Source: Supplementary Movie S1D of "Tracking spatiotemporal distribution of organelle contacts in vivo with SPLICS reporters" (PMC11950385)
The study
The authors use SPLICS, split-GFP reporters that fluoresce where two organelle membranes lie close together, to film four types of organelle contact in zebrafish neurons, fly wing neurons and mouse motor neuron-like cells.

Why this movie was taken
It belongs to the zebrafish time-lapse set. Rohon-Beard sensory neurons of living, anaesthetised embryos, about 24 h after fertilization, transiently express a short-range SPLICS probe and cytosolic DsRed through GAL4/UAS. By the panel order of the matching figure, this movie should show the ER–plasma membrane probe; the caption gives only the movie number, so this is inferred. The probe is expected to give dots in the cell body and axons. One panel, one colour (yellow), with no key; it is probably the SPLICS signal, but this is not stated. Confocal, 63x objective; 26 frames. The methods give 3–6 s between frames and 2 min in total for such recordings; the exact interval here is not given. No clock or scale bar is visible in the frames supplied.

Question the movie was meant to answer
Do the labelled contact sites in the axons change position over time, and if so, how many, how fast and in what manner?

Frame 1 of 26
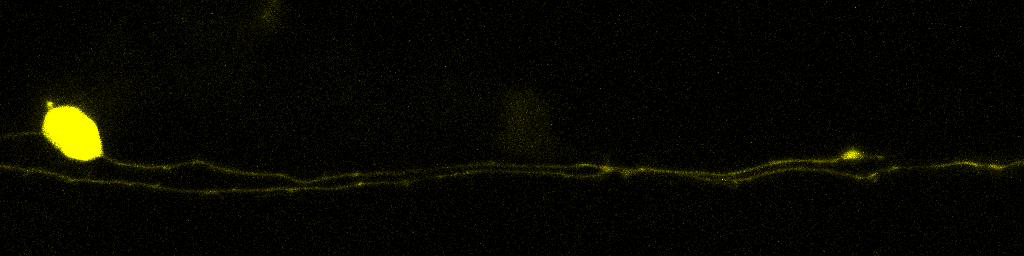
A Rohon-Beard neuron, a touch-sensing cell of the embryonic dorsal spinal cord, sits here with fine processes leaving opposite ends of its cell body, as expected for its ascending and descending central axons. A second axon, probably from a labelled neuron outside the field, runs beside one of them, and the two converge in places, consistent with bundling in the dorsal tract. The small knob on the cell body could be a short protrusion or the base of a peripheral, skin-directed neurite.

If this is the ER–plasma membrane probe, split-GFP fragments on the two membranes fluoresce where they come within roughly 10 nm. In other cells such contacts transfer lipids and support calcium refilling of the ER. Because reassembled split GFP is very stable, a moving dot would report a travelling labelled site better than contacts forming and breaking.

The cell body is saturated, so any contacts inside it cannot be resolved. The axons carry a faint, nearly continuous signal with small brighter spots and one prominent swelling far along the upper axon, perhaps a varicosity or growth cone. That continuity could mean extensive ER–membrane apposition, but a cytosolic fill such as DsRed would look similar. One frame cannot show whether any spot moves.

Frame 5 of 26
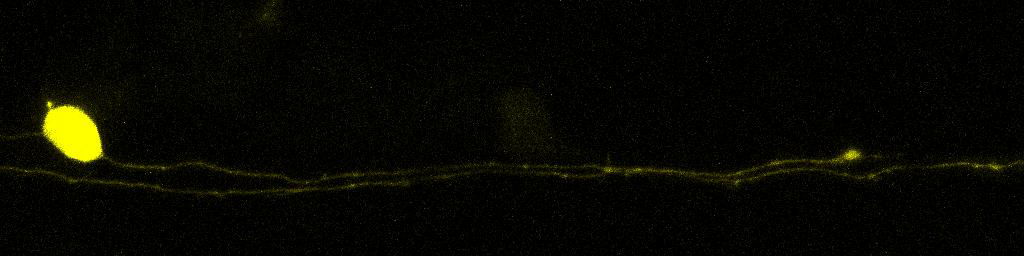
Both axons are already carrying labelled sites toward the soma's end of the field, alongside signal that stays put. On the neighbouring lower axon, one bright spot advances by nearly half a cell-body length between frames 1 and 3. With a soma of 15–20 µm and the stated frame rate, that is about 0.5–1.4 µm/s, within the range of microtubule motors; it then becomes too faint to follow. On the upper axon, the visible neuron's own, a stretched bright segment probably runs about twice as fast over the same frames and contracts to a small spot that almost stops. If the axon is traced correctly back to the visible soma, this is retrograde transport.

A second, brighter spot on the lower axon sits nearly still through frame 3 and begins to creep the same way by frame 5, so it is paused rather than firmly anchored. The swelling, the far bright stretch and the places where the axons meet do not move. They could be ER tethered to the plasma membrane or varicosities filled with probe. A growth cone would also look still: Rohon-Beard central growth cones advance at about 50 µm/h once the axon is long (PMC3121664).

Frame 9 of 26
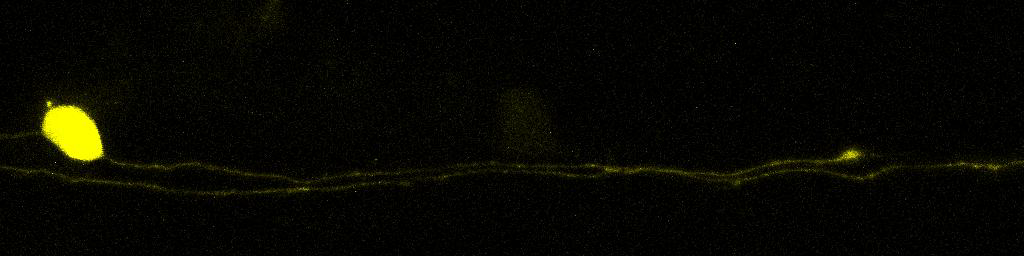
Two labelled sites on the lower axon now travel close together toward the level of the visible soma. The formerly paused one advances and halts again at the same place in frames 6 and 7. A second spot, probably the faster one seen earlier, comes up from behind in frame 6 and is almost touching it in frame 7. Both then move on through frames 8 and 9 to where the axons converge, about half a cell-body length in two intervals. Under the earlier assumptions that is roughly 0.5–1.5 µm/s. The arrest of one cargo and the catching-up of another fit independent motor-driven organelles on shared microtubules. This axon's own soma is not identified, so anterograde and retrograde cannot be told apart on it.

The upper axon carries cargo too. A spot emerges on the soma side of the mid-course meeting point in frames 7–9, while the one that ran earlier only creeps toward the soma.

For an ER–plasma membrane probe, moving spots may be ER elements sliding beneath the membrane with their contacts, or vesicles carrying assembled reporter. The swelling and the far bright stretch stay put.

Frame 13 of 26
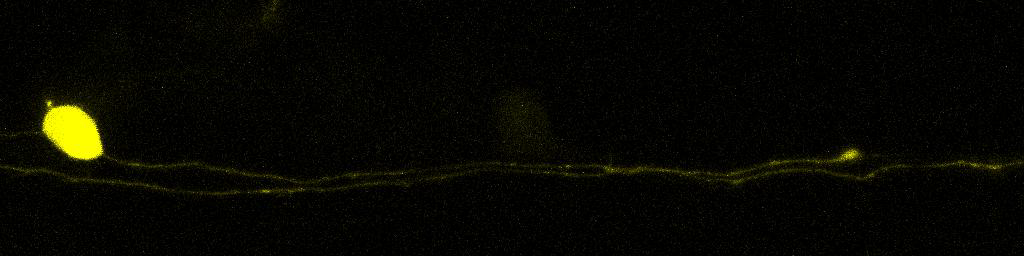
Cargo on the lower axon runs on past the meeting point and then nearly halts, while the visible neuron's own axon delivers cargo toward its soma. In frame 10 two equally bright spots are resolved on the lower axon. By frame 11 they coincide as one brighter focus, half a cell-body length beyond the frame 9 position, and this creeps only slightly through frame 13. The run is about 0.6–2 µm/s under the earlier assumptions. The joint brightness suggests that the two have stopped at the same place, perhaps at a tether or obstacle. In zebrafish Rohon-Beard axons, moving mitochondria pause more often near a stationary one (PMC6579510), so cargo meeting cargo may itself favour a halt.

On the upper axon, a spot less than one cell-body length from the soma moves closer between frames 9 and 13, at about 0.2–0.5 µm/s. This is clearly retrograde. Farther out, the spot that left the mid-course meeting point also keeps advancing toward the soma, and another creeps.

Contacts forming in sequence are less likely than carried sites, because reassembled split GFP should leave a lasting trail. An ER element dragged with its contact and an endosome carrying internalized reporter both remain possible. The upper swelling and far bright sites stay put.

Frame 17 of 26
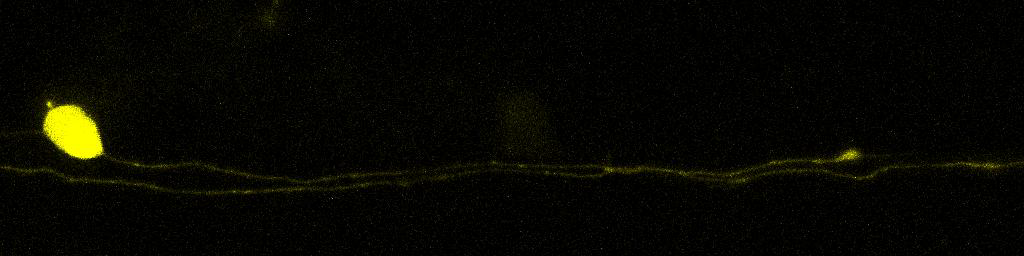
The visible neuron's axon carries a labelled cargo steadily toward the soma: the spot that left the mid-course meeting point runs about two thirds of a cell-body length between frames 13 and 17. That is about 0.4–1.1 µm/s under the earlier assumptions. The slower spot ahead of it also moves on by frame 17, while the cargo nearest the soma stays halted. The three behave independently on one axon, which argues against the whole axon or embryo sliding.

On the lower axon, the bright double focus creeps through frame 15 at about 0.1–0.2 µm/s, then gives way in frame 16 to two weaker spots. By frame 17 one has barely shifted, and the other lies slightly ahead in the established direction. The two cargoes are probably parting, one still held and one released. Bleaching is too gradual to explain the abrupt dimming; departure from the focal plane or spreading along the axon could account for the rest of it. Dissolution of the contact is less likely, because reassembled split GFP is so stable.

The swelling and the far stretch remain in place through sixteen intervals.

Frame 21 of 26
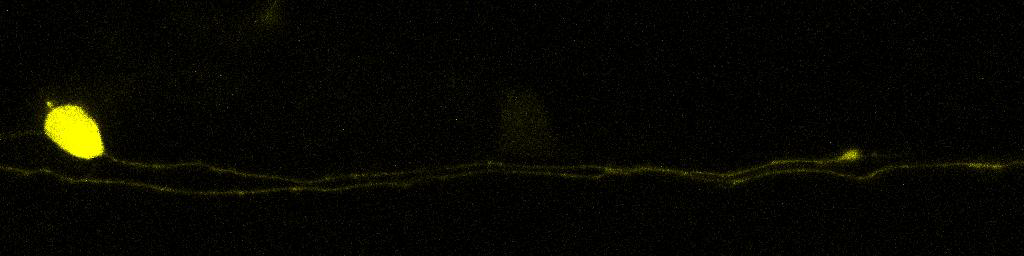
One labelled cargo on the lower axon breaks away and runs toward the level of the visible soma, leaving another behind. The leading spot covers about one cell-body length between frames 17 and 21, roughly 0.6–1.6 µm/s under the earlier assumptions, and grows fainter and more stretched as it speeds up. The trailing spot, about two cell-body lengths beyond the soma, stays nearly still through frame 21. The two were last seen together as a single bright focus, so this is best read as one cargo regaining its motor while the other remains held. Cargo resuming in its original direction after a pause is also typical of mitochondria in Rohon-Beard axons (PMC6579510).

On the upper axon, the spot from the mid-course meeting point slows as it nears the other, almost stationary spot. The one closest to the soma fades after frame 19.

The lower axon brightens at the soma-side meeting point in frame 21. Faint spots in frames 18–20 lead toward it, so a further cargo may be arriving, but this track is tentative. The swelling and far bright stretch have held position for twenty intervals.

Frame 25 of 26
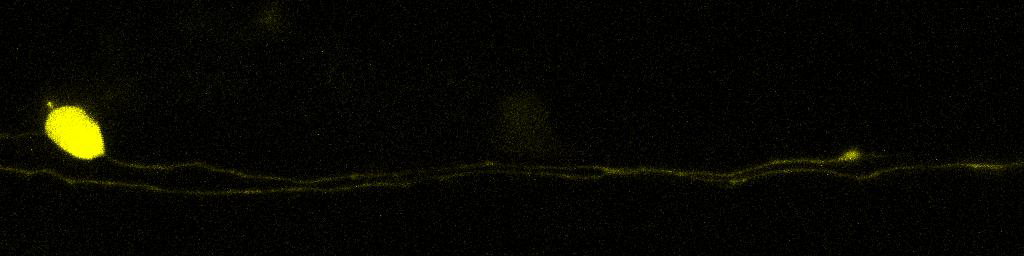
The running cargo on the lower axon reaches the stretch beneath the visible soma, completing the longest journey seen so far. It continues from frame 21, appears as the bright point under the soma in frame 23, slows by frame 24 and is no longer distinct in frame 25. Since frame 17 it has covered about two cell-body lengths, averaging roughly 0.7–2 µm/s under the earlier assumptions and faster than that between frames 21 and 23. This distance and steady direction make motor-driven transport much more likely than diffusion or separate contacts flickering on.

The cargo it left behind stays about two cell-body lengths beyond the soma, shifting only slightly back and forth, as if tethered. The brightening near the soma-side meeting point persists in frame 22 and then fades, so a further cargo there remains unproven. On the upper axon, one spot stays where its slow approach to the soma ended.

The swelling, the far bright stretch and the meeting points have held position for twenty-four intervals, about 1–2.5 min. Mobile and stationary signals therefore coexist in both axons.

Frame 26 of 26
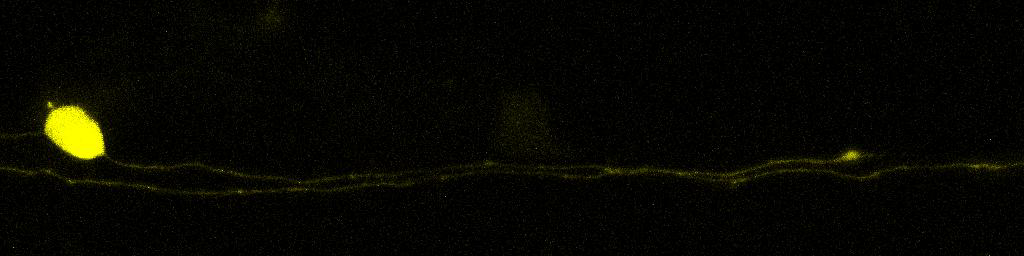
The neuron and its neighbour show no clear transport run in this last interval. The held cargo on the lower axon shifts slightly within its usual range, and the swelling, far bright stretch and meeting points keep their places.

Across all 25 intervals, roughly 1–2.5 min, about five labelled sites moved: two on the lower axon and three on the upper. All net movement was toward the soma's end of the field, in runs of about 0.5–2 µm/s, sometimes faster, broken by pauses or slow creep. The site nearest the soma was on the neuron's own axon and was therefore moving retrogradely. This pattern suggests intermittent microtubule-motor transport, probably by dynein where it is retrograde, alongside stationary signal. Whether the moving sites were ER–plasma membrane contacts or endosomes carrying stable reporter cannot be settled from this single signal.

The upper axon seems to taper into a faint tip just beyond its swelling, so the swelling could be a growth cone rather than an anchored site. At about 50 µm/h (PMC3121664), a growth cone would advance only a micrometre or two in this time.

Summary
Rohon-Beard neurons sense touch and send central axons along the embryo's dorsal spinal cord. Here one labelled neuron extends processes from opposite ends of its cell body. One runs beside, and repeatedly meets, an axon probably belonging to a neuron outside the field. If the signal is the ER–plasma membrane SPLICS probe, brightness marks membranes held about 10 nm apart, or stable reporter assembled there earlier.

Both axons carry moving labelled sites. On the neighbouring (lower) axon, one spot is paused in frames 1–3 while another comes from farther out and probably catches up with it by frame 7 (about 18–36 s). The pair runs on, coincides by frame 11, creeps until frame 15, then separates. One stays held from frame 17; the other runs until it is beneath the visible soma in frame 24 (about 69–138 s). On the neuron's own (upper) axon, one site runs and then creeps, one travels steadily in frames 7–21, and one approaches the soma in frames 8–13 and pauses. The swelling, far bright stretch and meeting points do not move. Runs broken by pauses suggest intermittent microtubule-motor transport, though no motor or microtubule is labelled.

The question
Yes, labelled sites change position. About five moved, two on the lower axon and three on the upper; a sixth, on the lower axon in frames 18–22, is tentative. All went toward the soma's end of the field, and no convincing movement the other way was found. Runs average roughly 0.5–2 µm/s, with brief faster steps, and slow phases about 0.1–0.5 µm/s. The longest single run covers about two cell-body lengths in frames 17–24. Speeds assume a 15–20 µm soma and 3–6 s per frame, and identities where spots meet or fade are inferred. The site nearest the soma moves retrogradely, and so do the other upper-axon sites if that axon is traced correctly. Direction relative to the cell body is unknown on the lower axon. The saturated soma hides any contacts inside it, and faint sites may be missed, so five is not a full count. Whether a moving site was a live contact or an endosome carrying reassembled reporter remains open.

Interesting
All net movement is in one direction. A retrograde bias would suit endosomes, autophagosomes or lysosomes returning to the soma; lysosomes do travel retrogradely in zebrafish sensory axons (PMC3585007). It could also mean ER elements pulled by dynein. Confidence is high in the shared direction, low in the cargo. Endosome, lysosome and ER markers, and dynein inhibition, would test this.

Two cargoes meet, stop together and part again. In Rohon-Beard axons, mitochondria pause more often near a stationary mitochondrion (PMC6579510), so a local obstacle or tether may stop different cargo. One meeting could be chance. Mapping many pauses against stationary organelles would show whether these places are real stops.

The upper axon appears to end in the swelling, with a faint tip beyond it, while its neighbour continues. It could be a growth cone following an earlier axon. Confidence is moderate to low, because a dim continuation could be missed. Filming for an hour with a membrane marker would show whether it advances.

The axons also carry nearly continuous signal. This could be extensive ER–membrane apposition, reporter spread along membranes, or DsRed fill. Separate channels, single-fragment controls and a reversible contact reporter would distinguish these.

